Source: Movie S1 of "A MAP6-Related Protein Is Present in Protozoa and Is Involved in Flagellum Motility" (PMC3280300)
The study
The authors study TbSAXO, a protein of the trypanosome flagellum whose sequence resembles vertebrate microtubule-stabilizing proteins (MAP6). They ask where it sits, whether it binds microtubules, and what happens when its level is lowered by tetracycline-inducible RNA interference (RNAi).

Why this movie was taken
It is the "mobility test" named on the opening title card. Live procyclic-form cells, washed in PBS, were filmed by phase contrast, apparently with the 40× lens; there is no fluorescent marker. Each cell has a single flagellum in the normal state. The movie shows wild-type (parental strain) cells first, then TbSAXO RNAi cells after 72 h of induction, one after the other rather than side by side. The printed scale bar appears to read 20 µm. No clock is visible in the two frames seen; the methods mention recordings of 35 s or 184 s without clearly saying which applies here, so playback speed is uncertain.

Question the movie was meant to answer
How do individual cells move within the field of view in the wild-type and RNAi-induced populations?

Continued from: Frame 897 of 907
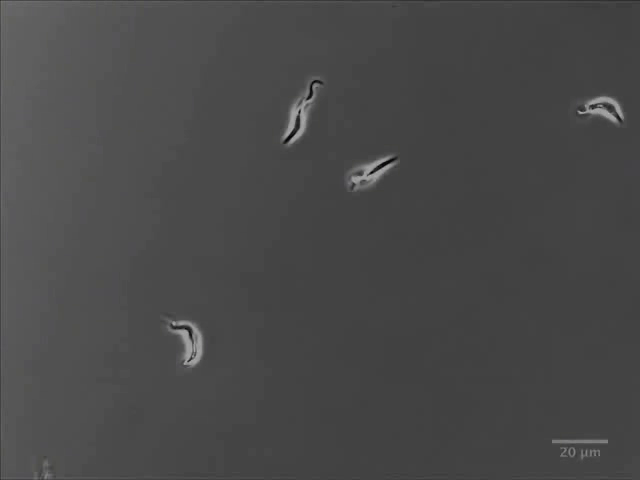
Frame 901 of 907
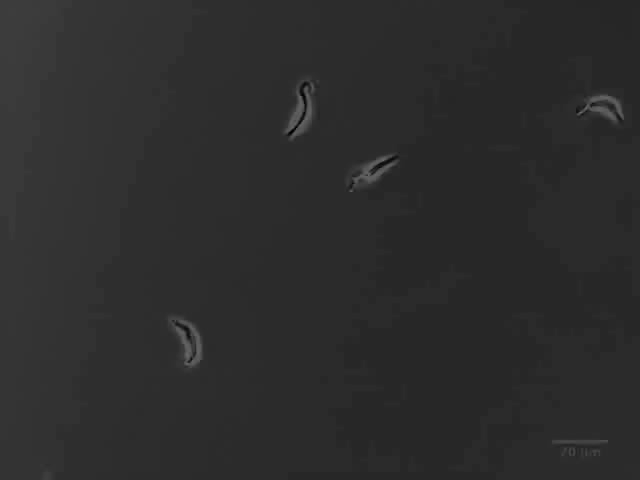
The TbSAXO-depleted trypanosomes make one last round of bending that again yields almost no travel. In the left cell of the central pair, the thin, probably flagellar end goes from an open S to a tight hook, while the thick end follows it by only about 3 µm. The lower cell relaxes its bent upper end into a gentler arc with its other end shifting about 1 µm, and the cell near the edge opens the curl at its thin end while its body stays put. The neighbour changes only slightly, at its defocused end.

All of this happens in a single step between held images. The fade-out steps in wild type carried each cell about 9–20 µm; they span about eight frames against about six here, so equal times would still give wild type roughly 6–15 µm. Depleted cells thus reshape the flagellar end strongly but gain little from it. That fits an axoneme that can still bend but beats too slowly or with too little coordination to propel the cell; individual waves remain unresolved.

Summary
A procyclic trypanosome swims by bending a flagellum attached along its body. From other work, dynein-driven waves usually run from tip to base and pull the cell flagellum tip first (PMC9536576). Wild-type cells swim from about frame 181. By frame 235, traceable cells have covered about 100–140 µm on independent, often opposed paths, with the thin, probably flagellar end leading where resolved. Pace varies, roughly 4–12 µm/s if playback is 25–30 frames per second, and travel continues until the clip fades out (frames 345–373).

After 72 h of TbSAXO RNAi, cells keep the slender form and bend throughout (frames 461–901). Their thin ends coil, hook and reopen while the bodies rock or turn. From frame 469 to 901, the three complete cells shift only about 30–35, 9–14 and 5–6 µm. The flagellum therefore still bends, so at least some dyneins work, but little of that bending becomes sustained thrust. Slow, weak, uncoordinated or poorly propagated waves could explain this, but individual waves are not resolved.

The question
Wild-type cells cross much of the field on sustained, independent paths (frames 189–235 and 235–355). TbSAXO RNAi cells bend vigorously but mostly rock, pivot and creep near their starting places (frames 461–901). Even the most mobile one averages only about 0.3 µm/s.

The movie answers how cells move clearly for the individuals shown. Both clips are marked sevenfold speed with a 20 µm scale bar. Each wild-type image is held for about eight frames and each RNAi image for about six, so single steps are not directly comparable, but this difference of about a third is far smaller than the more than tenfold gap in pace. The movie answers only partly for the populations and for the cause: few cells appear, there is no uninduced or rescue control, and wave direction and axonemal structure are not visible.

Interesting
1. In depleted cells, the strongest bends form at the thin, probably flagellar end (frames 469–901), but so do those of a wild-type cell in the study's close-up film (Movie S2). What differs there is tempo and form: the RNAi cell makes deep hooks that persist over many frames and rocks its rear, while the wild-type tip changes shape almost every frame. Slow, irregular beating may thus matter more than where bends form. Low to moderate confidence, from one cell each and assuming equal playback. High-speed imaging with a flagellar marker could trace each wave, and electron microscopy could check the axoneme and paraflagellar rod.

2. Depleted cells differ about five- to sixfold in net displacement, and one moves in brief bursts (frame 801). Uneven knockdown or inherited older flagella could explain this, or simply chance turning. Low to moderate confidence with so few cells. Tracking many cells, then staining each for TbSAXO, would test it.

3. Depleted cells lie mostly near one plane, whereas several wild-type cells are strongly defocused (frames 189 and 469). Weak propulsion may let cells settle, as paralysed procyclic cells lacking a paraflagellar rod protein do (PMC549545). Low confidence, because focus and contrast differ between clips. Sedimentation assays or three-dimensional tracking, including uninduced and rescued cells, would test this.

